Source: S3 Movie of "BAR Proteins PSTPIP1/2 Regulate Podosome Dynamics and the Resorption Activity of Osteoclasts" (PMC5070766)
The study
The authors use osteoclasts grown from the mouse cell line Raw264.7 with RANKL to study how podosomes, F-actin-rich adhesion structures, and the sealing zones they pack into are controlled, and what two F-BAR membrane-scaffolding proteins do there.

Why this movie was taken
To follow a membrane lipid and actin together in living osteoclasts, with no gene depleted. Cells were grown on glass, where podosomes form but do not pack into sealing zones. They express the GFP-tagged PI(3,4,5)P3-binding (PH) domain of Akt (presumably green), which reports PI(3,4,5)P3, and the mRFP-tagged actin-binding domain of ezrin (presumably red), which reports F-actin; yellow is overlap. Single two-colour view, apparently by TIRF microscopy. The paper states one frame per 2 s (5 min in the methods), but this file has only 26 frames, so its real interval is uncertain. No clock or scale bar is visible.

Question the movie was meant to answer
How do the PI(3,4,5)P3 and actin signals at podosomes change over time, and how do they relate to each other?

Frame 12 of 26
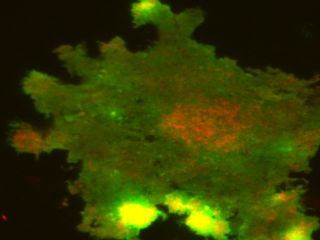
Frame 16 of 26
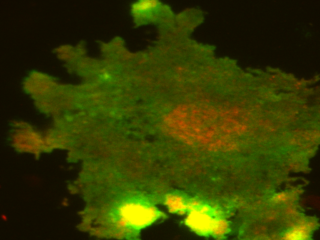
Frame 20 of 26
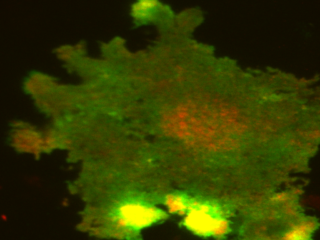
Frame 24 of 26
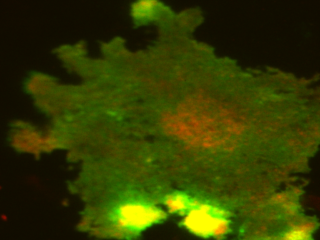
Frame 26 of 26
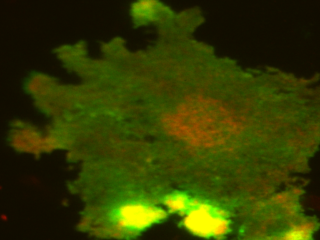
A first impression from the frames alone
One site goes lipid-rich, actin-rich, then lipid-rich again, and the returning lipid seems to enter from the main-cluster side. Seen: Akt-PH is high at the tip at about frames 12-13. F-actin then dominates to about 19-20, and Akt-PH rises again by 24-26 as the actin spots shrink. From about 19 to 24 the actin-rich part lies on the notch side and Akt-PH on the side joined to the main cluster; the actin-rich rim is then progressively overlapped until little is left at 25-26. Known: excitable PI(3,4,5)P3/actin systems with delayed negative feedback can produce repeated, laterally moving phases. Inference: the tip may be undergoing a travelling cycle, with lipid re-invading from the neighbouring cluster, and not only a single lipid-triggered assembly. Only about one cycle is visible.

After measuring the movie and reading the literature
Lipid signal returns inside one osteoclast adhesion patch
In one small adhesion patch of one bone-resorbing cell, a signalling-lipid probe brightened, dimmed while actin was high, then brightened again from a spot inside the patch and spread over the actin-rich rim, rather than visibly invading from the neighbouring cluster.

What is missing comes first: a feedback cycle cannot be proved from 26 frames without a longer recording, drug treatment or a membrane marker, and the one statistical test available was borderline (surrogates match the recurrence in 8% of cases at the tip). The finding rests on one patch in one cell, with recurrence at 2 of 14 unsaturated actin sites.

The sequence itself is there. Akt-PH in the tip rises to 193 at frame 13, dips to 179 at 17 and reaches 216 at 26, while actin rises over frames 10-16, stays high to about 23 and then falls. Block noise is about 2 grey levels. Drift is negligible, the cell interior only dims, and the tip centre is unclipped during the dip and the second onset; the last frames are clipped, so the final height is unknown. Sharpness falls slowly, but at the notch-side rim actin falls as lipid rises, which focus or spillover would not give. The actin-dominant area shrinks from 146 to 32 pixels and lies on the notch side, as the reader said.

The proposed source is not supported. The returning lipid first appears at frame 18 near (179,198), inside the tip, in 12 of 12 analysis settings. It then spreads both ways, reaching the notch rim at frames 24-25. The stretch joining tip and main cluster brightens later or hardly at all. The slow brightening of the main cluster and the overall right-to-left onset explain the impression.

At the focus, lipid and actin each rise twice: lipid at 13, actin at 16, lipid again from 18, actin again at 23. This favours renewed signalling and assembly over a disassembly product there, although the probe also reads PI(3,4)P2. The second site shows almost no actin response, and isolated lipid flares occur elsewhere, so two unrelated events, or a local membrane fold, remain possible.

The source paper's Fig 2 shows a single pulse per podosome, with lipid after actin; our first pulse has the opposite order. Recurrence was not found in the passages read. Nearest known is the review PMC12111861, on oscillating actin waves around 3-phosphoinositide areas in macrophages, suggested also for osteoclasts; similar borders are known in Dictyostelium. What is left as new is one candidate recurrence in an osteoclast patch; its cause is untested.

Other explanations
1) Lipid re-enters from the main cluster (reader's idea), 0.1. For: the main cluster's edge brightens steadily; a plane fit gives earlier onset on the right (-0.20 frames/px, R2 0.36); at x204-208 on the cluster side slow brightening is already under way at f17-19. Against: the stretch between (x192-200) rises at f20-24 or barely, after the interior at f18.
2) Spillover or saturation, <0.05. For: clipped neighbours and late clipping. Against: unclipped, internal onset separate from the main patch; opposite red change at the rim.
3) Focus, or a local membrane fold adding probe, 0.15. For: sharpness falls in f14-26; at the focus itself both channels rise; no membrane marker. Against: opposite channel changes at the rim, no cell-wide change.
4) Two unrelated flares, or successive podosome generations in the same patch, 0.35 (overlaps the best explanation). For: Akt-PH flares without matched actin near (148,160) and (105,75); borderline surrogate test. Against: two lipid-then-actin sequences at the same focus with similar lags of 3-5 frames.
5) Second phase is PI(3,4)P2 made by SHIP1/2 during disassembly, 0.15. For: PH-Akt1 described as a PIP3/PI(3,4)P2 biosensor (abstract); paper's model; rim actin falls. Against: actin rises at the focus after the second lipid onset. Not separable with this probe.

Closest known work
Nearest opened: PMC12111861 (review). Same: phagocyte ventral membrane, actin rim bordering a 3-phosphoinositide area, oscillation (166 s in macrophages), SHIP2 lagging actin by about 21 s; proposes oscillatory organisation for osteoclasts. Differs: FcgammaR-triggered macrophage rings; no Akt-PH/actin recurrence in an osteoclast patch in the passages read.
PMC5070766 (source, opened): same cell and probes; one pulse per podosome, lipid after actin; no recurrence seen.
PMC2851664 (opened): Dictyostelium actin waves at borders of PIP3-rich areas, direction reverses. Differs in organism and scale.
PMC10202956 and PMC5802837 (abstracts only): podosome oscillations in immune cells or macrophages; no lipid in the abstracts.
PMC11933580 (keyword query gave no match; abstract only): PIP3 drives Cdc42 at macrophage podosomes.
Left as new: only the candidate same-site lipid-actin recurrence in one osteoclast patch.

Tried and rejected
Rejected as causes: drift, bleaching alone, cell-wide intensity change, saturation or spillover. Entry from the main cluster: onset along two paths and origin robustness go against it; the plane fit and the early slow brightening at x204-208 go for it but do not connect to the interior. Generality: census found 2 of 14 unsaturated sites, so the recurrence is not a general property here. Surrogate test borderline (0.08, 0.06). Biphasic detector on S4/S5 green gave 0-1 block above 15 per 26-frame window versus 12 here, but those movies are dimmer and show another protein, and red channels also give hits, so it is not specific. First lipid rise: green rises slightly earlier at the lower edge (R2 0.38), so the two pulses do not follow the same path. Papers on macrophage waves were read through a review; the primary paper was not found.

